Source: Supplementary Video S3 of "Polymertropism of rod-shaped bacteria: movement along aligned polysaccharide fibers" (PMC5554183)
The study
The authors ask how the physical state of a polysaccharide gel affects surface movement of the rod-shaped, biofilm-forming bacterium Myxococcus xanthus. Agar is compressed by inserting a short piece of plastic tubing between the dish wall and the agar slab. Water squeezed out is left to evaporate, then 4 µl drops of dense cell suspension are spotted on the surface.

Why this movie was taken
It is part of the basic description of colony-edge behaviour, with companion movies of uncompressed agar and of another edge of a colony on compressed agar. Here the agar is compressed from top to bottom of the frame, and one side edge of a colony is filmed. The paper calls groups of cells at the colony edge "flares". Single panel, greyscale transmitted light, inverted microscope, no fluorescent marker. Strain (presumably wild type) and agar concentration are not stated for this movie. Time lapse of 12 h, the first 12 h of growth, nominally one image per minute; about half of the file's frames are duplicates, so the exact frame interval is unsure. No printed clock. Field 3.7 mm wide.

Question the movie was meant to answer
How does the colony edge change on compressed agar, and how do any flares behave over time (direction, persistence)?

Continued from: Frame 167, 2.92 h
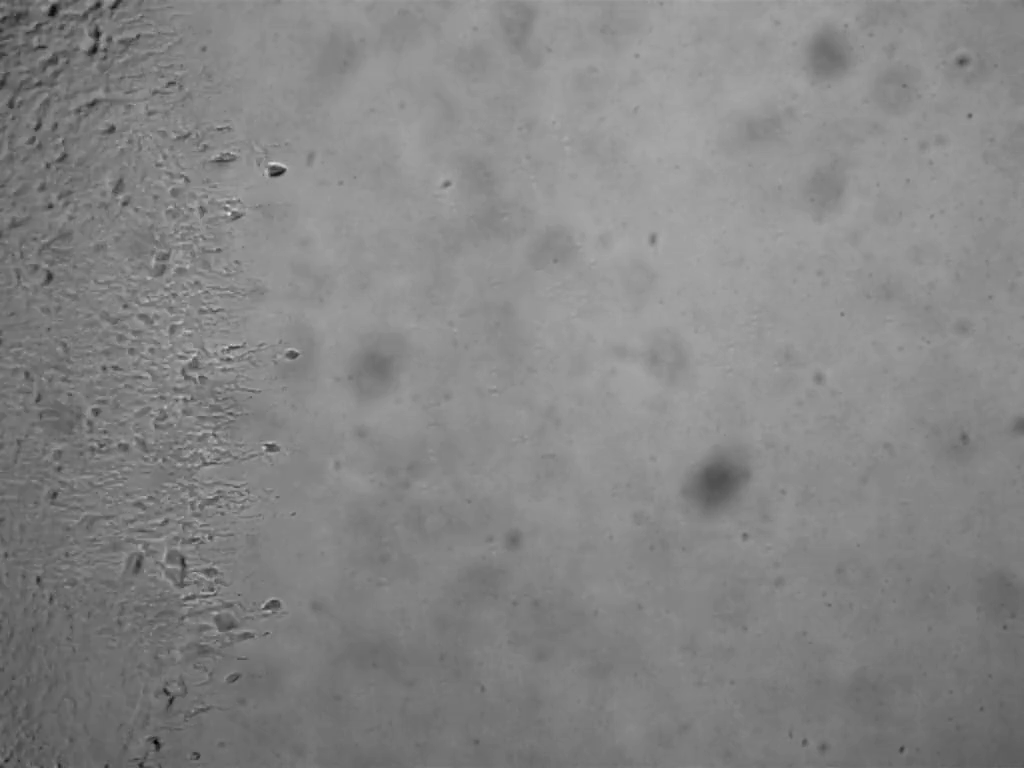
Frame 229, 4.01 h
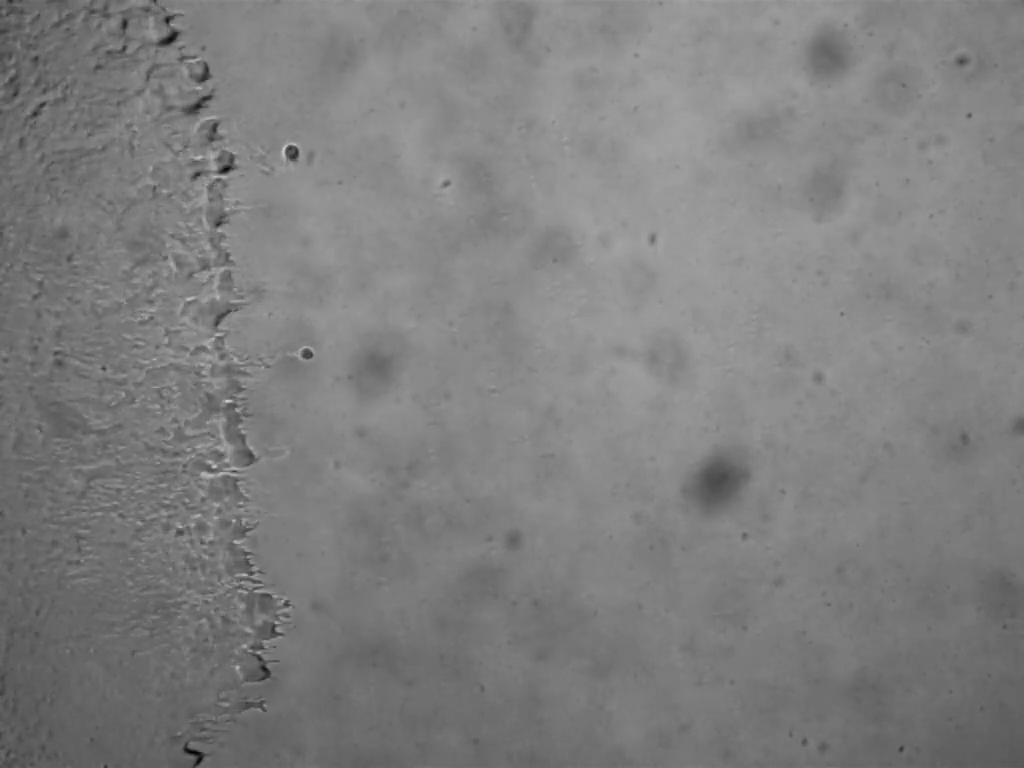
The colony is packing cells into a thick rim at its edge, replacing much of the loose fringe. Clumps behind the margin moved outward, one at about 1-1.5 µm per minute, and fused along the front, making a nearly continuous ridge in mid-edge by about 3.6 h while the layer behind flattened. The compact clumps I doubted were therefore real cell groups. Cells probably travel out along aligned routes and pile up, held by pili and exopolysaccharide; surface tension could help them fuse. Short spikes still point at right angles to compression, even though the ridge runs along it.

The backing mid-edge flare returned at roughly 2 µm per minute and joined the ridge, leaving a faint hooked track, probably slime. Such sustained retreat favours coordinated reversal over recoil. The lower-flank teardrop was also absorbed. Two balls remain outside: the upper mid-edge one slowed to about 1 µm per minute but held its line, while the upper-flank one rounded, stalled outward by about 3.5 h and drifted sideways, its heading lost again.

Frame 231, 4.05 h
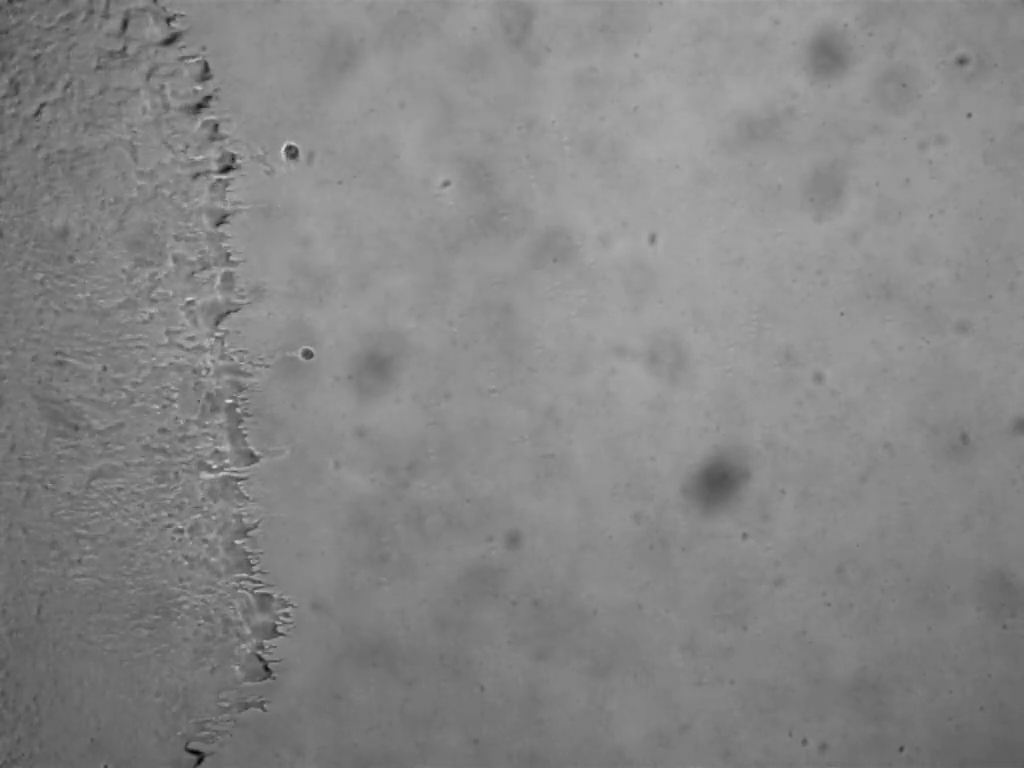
The rim is losing its smooth outline as short spikes sharpen along it, while its cells stay massed at the front. Near the upper flank a rounded clump has become angular, and a smooth stretch below it is now notched. On the lower flank, a few spikes may have gained about 10 µm at right angles to the compression, a distance gliding could just cover. Spikes were already sprouting along mid-edge and the lower flank a few minutes earlier, so this looks like spiking that is spreading to the upper rim, with aligned cells beginning to pull out of it. A shared physical cause, such as thinning of surface liquid that had rounded the clumps, could contribute.

The two detached balls did not measurably move and stayed round, so their cells still hold together without net pull. The hooked track also kept its shape, which fits slime left behind better than a moving cell stream. Inside, the fine relief changed too broadly to be read as regrouping, but the outward ridges persist.

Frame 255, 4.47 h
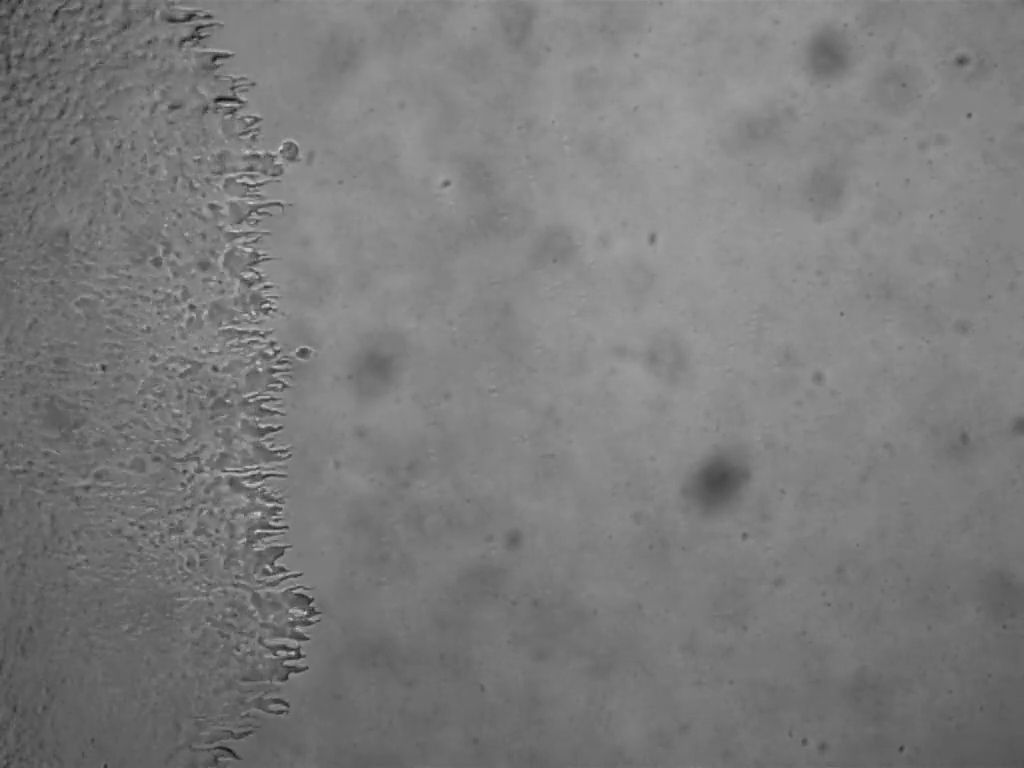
The packed rim is breaking into many narrow flares, and nearly the whole front is now advancing. It gained roughly 90-150 µm, about 4-6 µm per minute, faster than the earlier isolated flares if the frame timing is even. Tips advanced steadily, mostly at right angles to the compression, though several are hooked or tilted. This sustained advance favours cells pulling out of the rim over a change in surface liquid alone. Probably, massed cells aligned with the stressed agar now push out side by side, with pili and neighbours sustaining the group movement; a spreading liquid film may help.

The two detached balls barely moved, drifting back perhaps 10-15 µm, and the front caught up. Strands now touch the upper-flank ball, which has paled, perhaps as its cells flatten or begin rejoining. The hooked slime track has been overrun. Thus early escape gave those groups no lasting lead.

Behind the front, the smooth ridge has become a wider band of strands and rounded spots, either small clumps or gaps left by departing cells.

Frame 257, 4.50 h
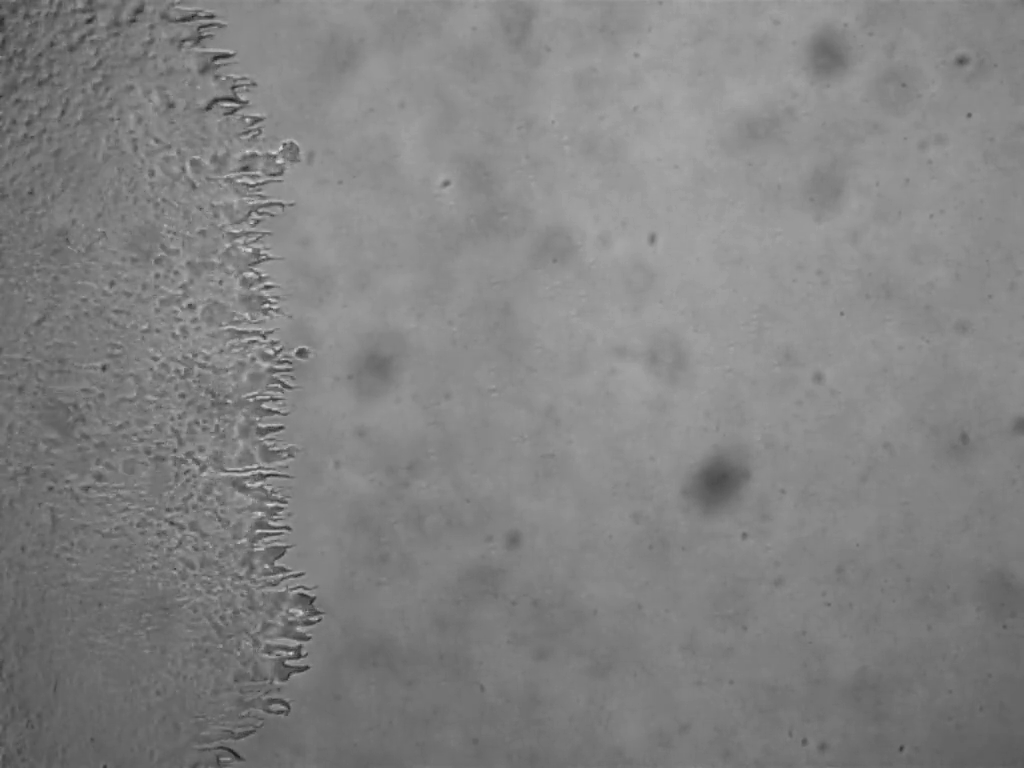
The front is still advancing as many narrow cell groups. Several tips in mid-edge and toward the upper flank gained about 10 µm, perhaps 15, at right angles to the compression. That fits the earlier 4-6 µm per minute, though so short a step is close to the limit of measurement. The hooked flare below the upper-flank ball lengthened while its tip straightened outward, so its cells are probably lining up with the stressed agar again.

The upper-flank ball did not travel, but it lost its smooth round outline and now looks lumpy where strands touch it. This strengthens the idea that its cells are rejoining the colony, perhaps as contact lets them align with neighbours or drains the liquid that kept them round. The mid-edge ball became more angular and may have slipped back about 5 µm, but it remains separate.

Behind the front, spots changed too widely to follow as individual groups, so whether they are clumps or gaps remains open.

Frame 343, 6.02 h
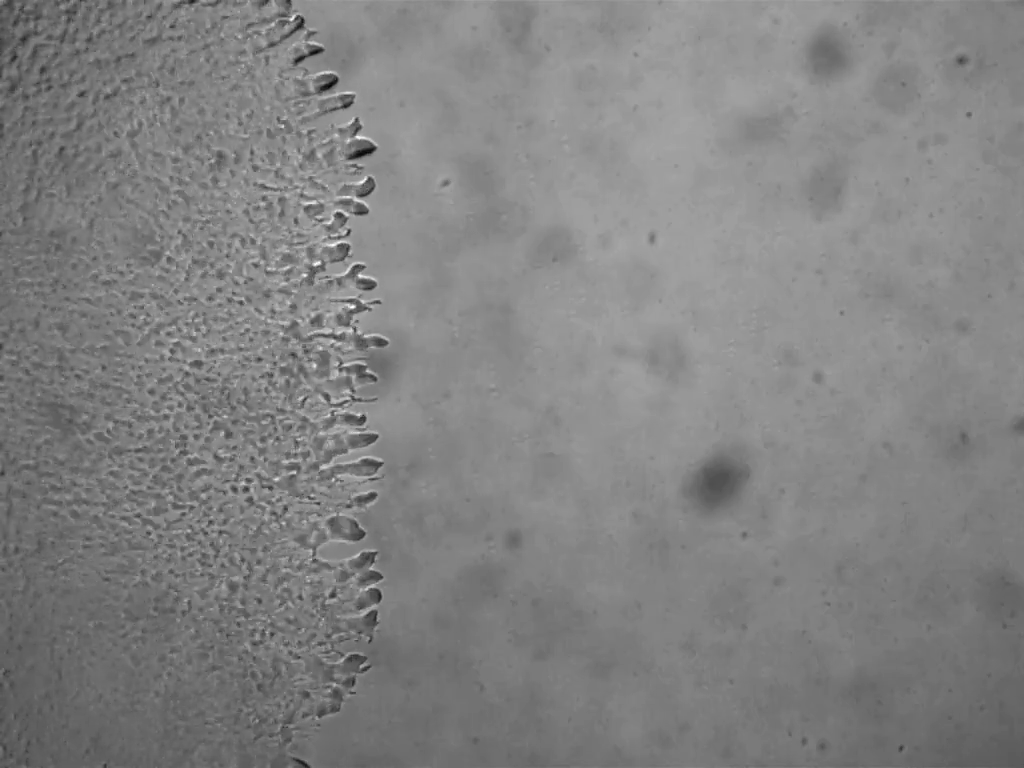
The flares have become a lasting, cooperative front, as many narrow strands merged into fewer, thicker cell groups. By about 5.3 h, most ended in the rounded or wedge-shaped heads seen now. The mid-edge front gained roughly 330 µm, moving at about 4-5 µm per minute until 5.0 h and then near 3. Perhaps the early burst used cells stored in the packed rim, and later advance depends on followers arriving. The flare bases moved forward as far, so cells are filling in behind and the colony itself is spreading.

The upper-flank ball did rejoin: by about 4.9 h it had become a wedge-headed flare, and it then advanced steadily at about 3 µm per minute. This supports recovered alignment, with pili and exopolysaccharide probably holding it together. The mid-edge ball was caught by the front at about 4.75 h and its cells moved on as part of a flare.

Headings stay near right angles to the compression. Several lower-flank flares share the upper flank's slight tilt, so that tilt is not simply outward spread; the local stress axis may be slightly rotated.

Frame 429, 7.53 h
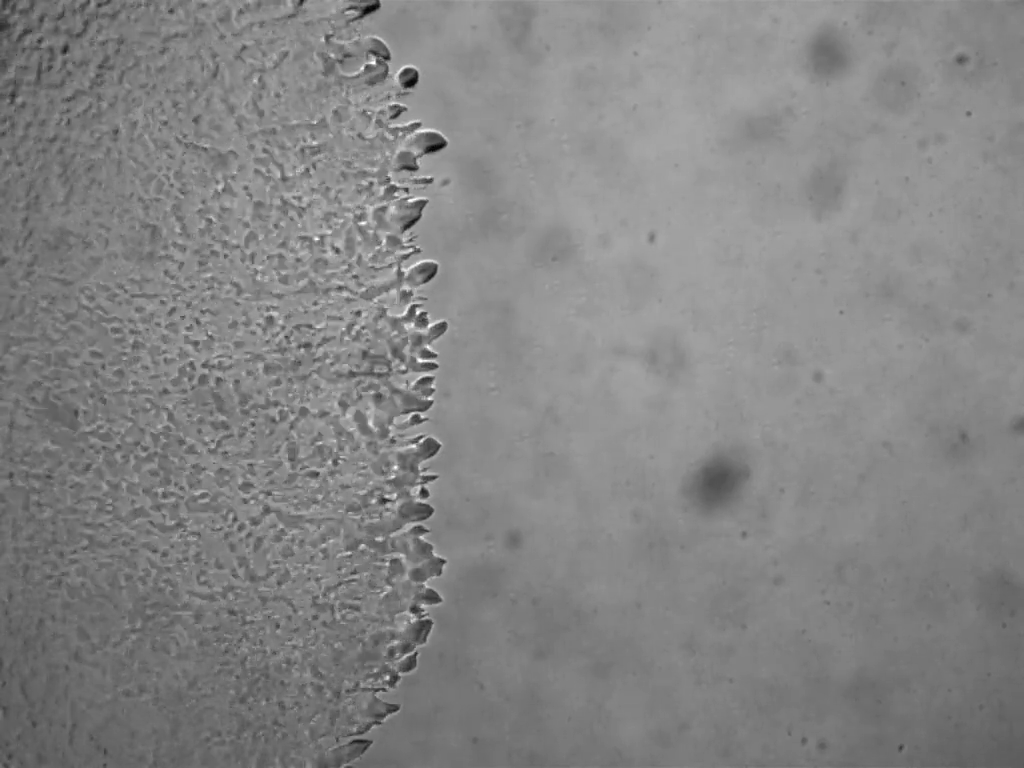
The front has settled into steady collective travel at right angles to the compression. Mid-edge tips gained about 220 µm at a nearly constant 2.5 µm per minute, and both flanks kept a similar pace. The prominent upper-flank flare advanced roughly 250 µm while drifting only about 20 µm sideways, although its head changed from wedge to spike to broad lobe. A persistent lane with a changing head suggests that cells keep reorganizing while the stressed agar guides the group, probably with help from pili and exopolysaccharide.

Many flares are now shorter and broader because their bases advanced farther than their tips. Followers are therefore filling the gaps, which weakens my suggestion that their arrival limits tip speed.

Higher on that flank, a flare tip rounded into a ball, nearly separated and slowed to about 1 µm per minute, while its neighbour curled. This repeats the earlier link between rounding and stalling and probably reflects lost alignment, though surface tension could contribute. Behind the front, the cell layer is coarsening into larger patches separated by a mesh. In the mid-edge layer, patches faintly begin to come and go at fixed spots about every 8-9 minutes from roughly 7.2 h, a first hint of cells moving back and forth in step.

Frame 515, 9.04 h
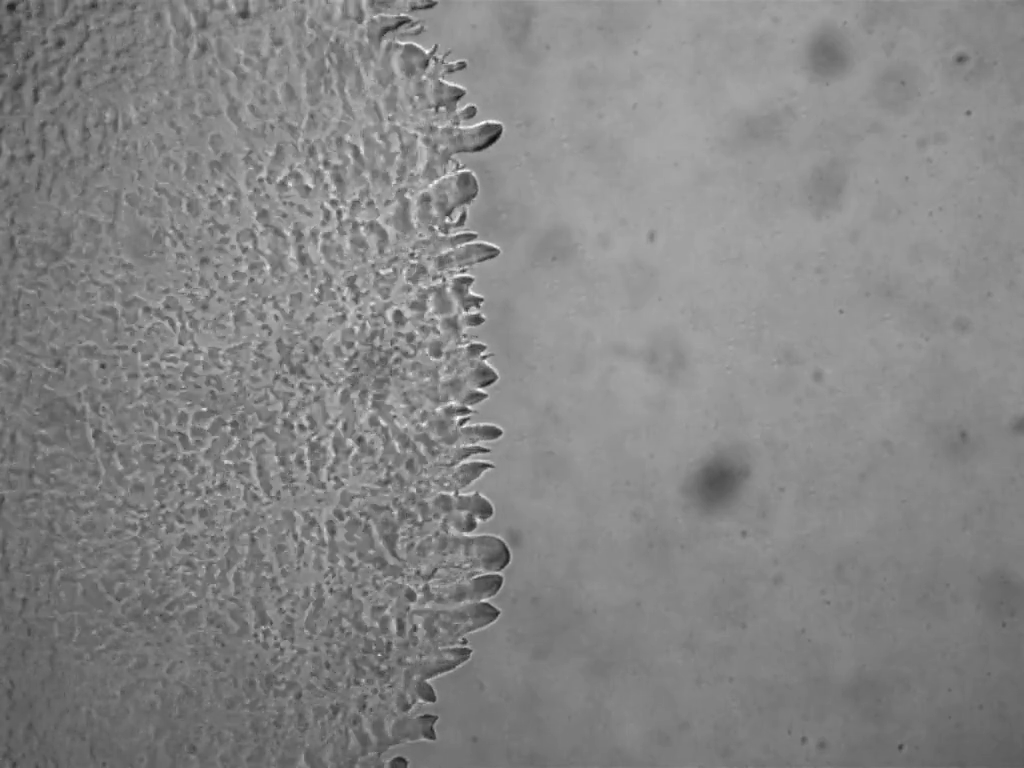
The colony keeps advancing as one front while the cells behind it begin to ripple. From mid-edge and the lower flank by about 8 h, and behind the upper flank from about 8.3 h, outward streaks and mesh give way to patches elongated along the compression axis, roughly 70-105 µm apart. These are travelling crests: dark and pale swap places at a given spot and return after about 8-9 minutes, and crests move both outward and inward at about 9-11 µm per minute, crossing one another. In other work, aligned *M. xanthus* cells ripple when opposing crests meet and their cells reverse, with native reversals near 8 minutes (PMC3459850). The match in timing suggests the same process, although single cells are not seen. The layer now shuttles in place while the front makes the net advance.

Most tips still gain about 2-2.5 µm per minute at right angles to the compression. Near the lower flank, several heads fused into a broad lobe that slowed only slightly, from about 3 to 2 µm per minute, and now leads. Rounding therefore need not mean stalling, as I had suggested, perhaps when followers stay connected.

On the upper flank, the nearly detached ball was reabsorbed by about 8.0 h, and its curled neighbour opened into a smooth margin that later grew new spikes. Individual flares are temporary; the heading persists.

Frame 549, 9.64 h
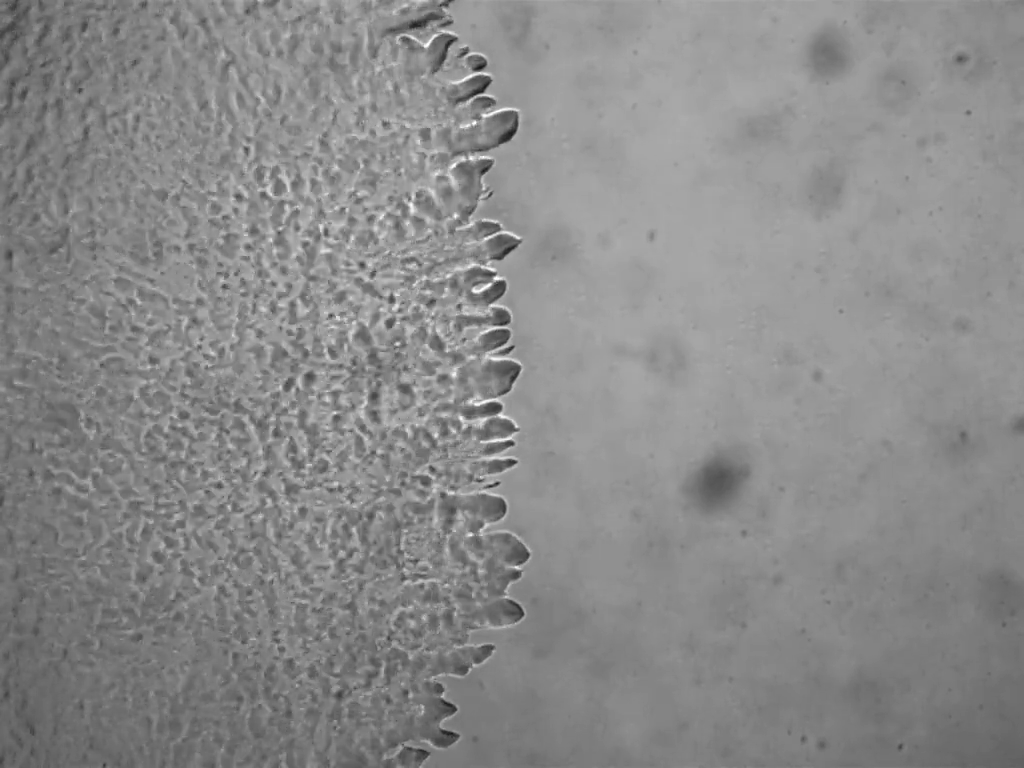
The cells keep the front moving at about 2 µm per minute, at right angles to the compression, while the groups along it change form. Near the upper flank the long flare gained about 60 µm and broadened, so it was slower than most of the edge (roughly 75-85 µm). In mid-edge, short ragged spikes became separate rounded fingers that kept pace. The leading lower-flank lobe largely merged with its neighbour by about 9.3 h, then sharpened to a point without changing pace. Head shape is therefore a poor guide to speed while followers stay connected, probably because pili, exopolysaccharide and shared alignment transmit movement through the group.

Behind the edge the ripples continue but weaken. Crests still cross in both directions about every 8-9 minutes, yet after about 9.3 h the patches look rounder and more scattered in mid-edge and behind the upper flank, and fine outward streaks reappear near the edge. Probably, reversals there are falling out of step, so the crests become short and patchy while the cells beneath keep their outward alignment.

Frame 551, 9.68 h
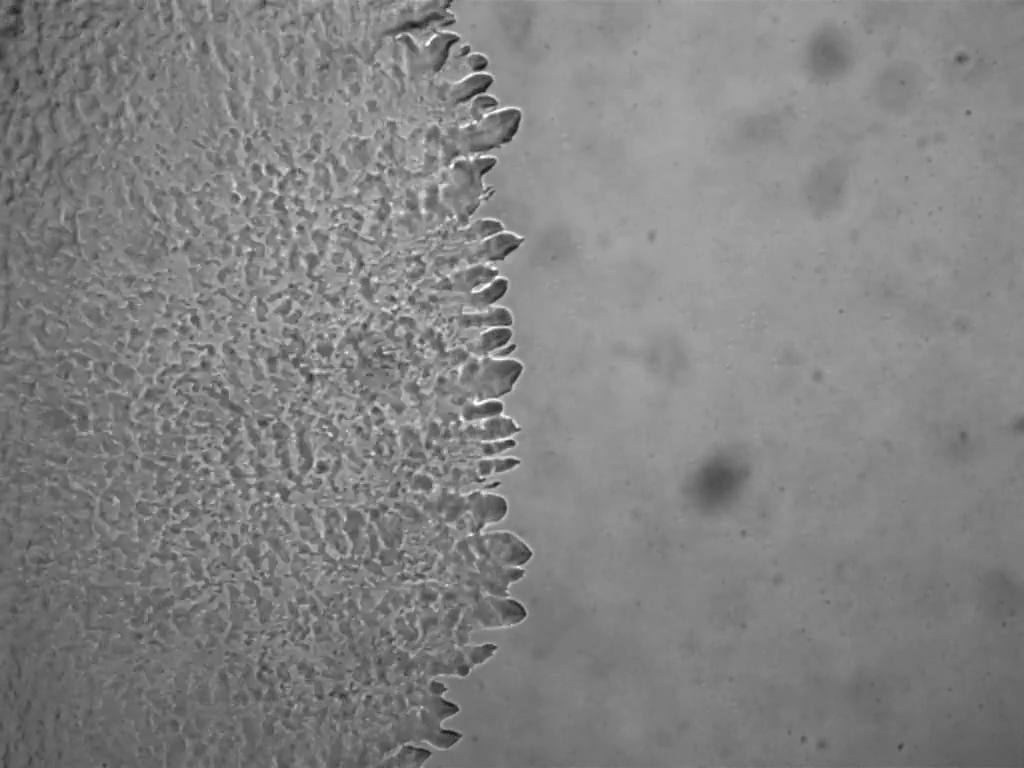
The cells at the front keep travelling outward in step. Most tips along mid-edge and both flanks gained roughly 5-10 µm at right angles to the compression, near the limit of measurement but compatible with the earlier pace of about 2 µm per minute. Pointed, rounded and broad heads all kept their shape and moved alike, which supports the view that connected followers matter more than head form.

The layer behind them looks far more changed: its patches are finer and more irregular, and few can be matched to earlier ones, while the flares stay sharp and in place. Rippling explains much of this. Crests that return every 8-9 minutes and travel in both directions should shift by about a quarter of a cycle in two minutes, enough to redraw the pattern while the layer as a whole stays put. The change is larger than over neighbouring steps of the same length, so the true gap between these images may be somewhat longer, or a change in illumination may add to it. Texture seen at single moments is thus a poor guide to order here; its rhythm over many minutes is the better one.

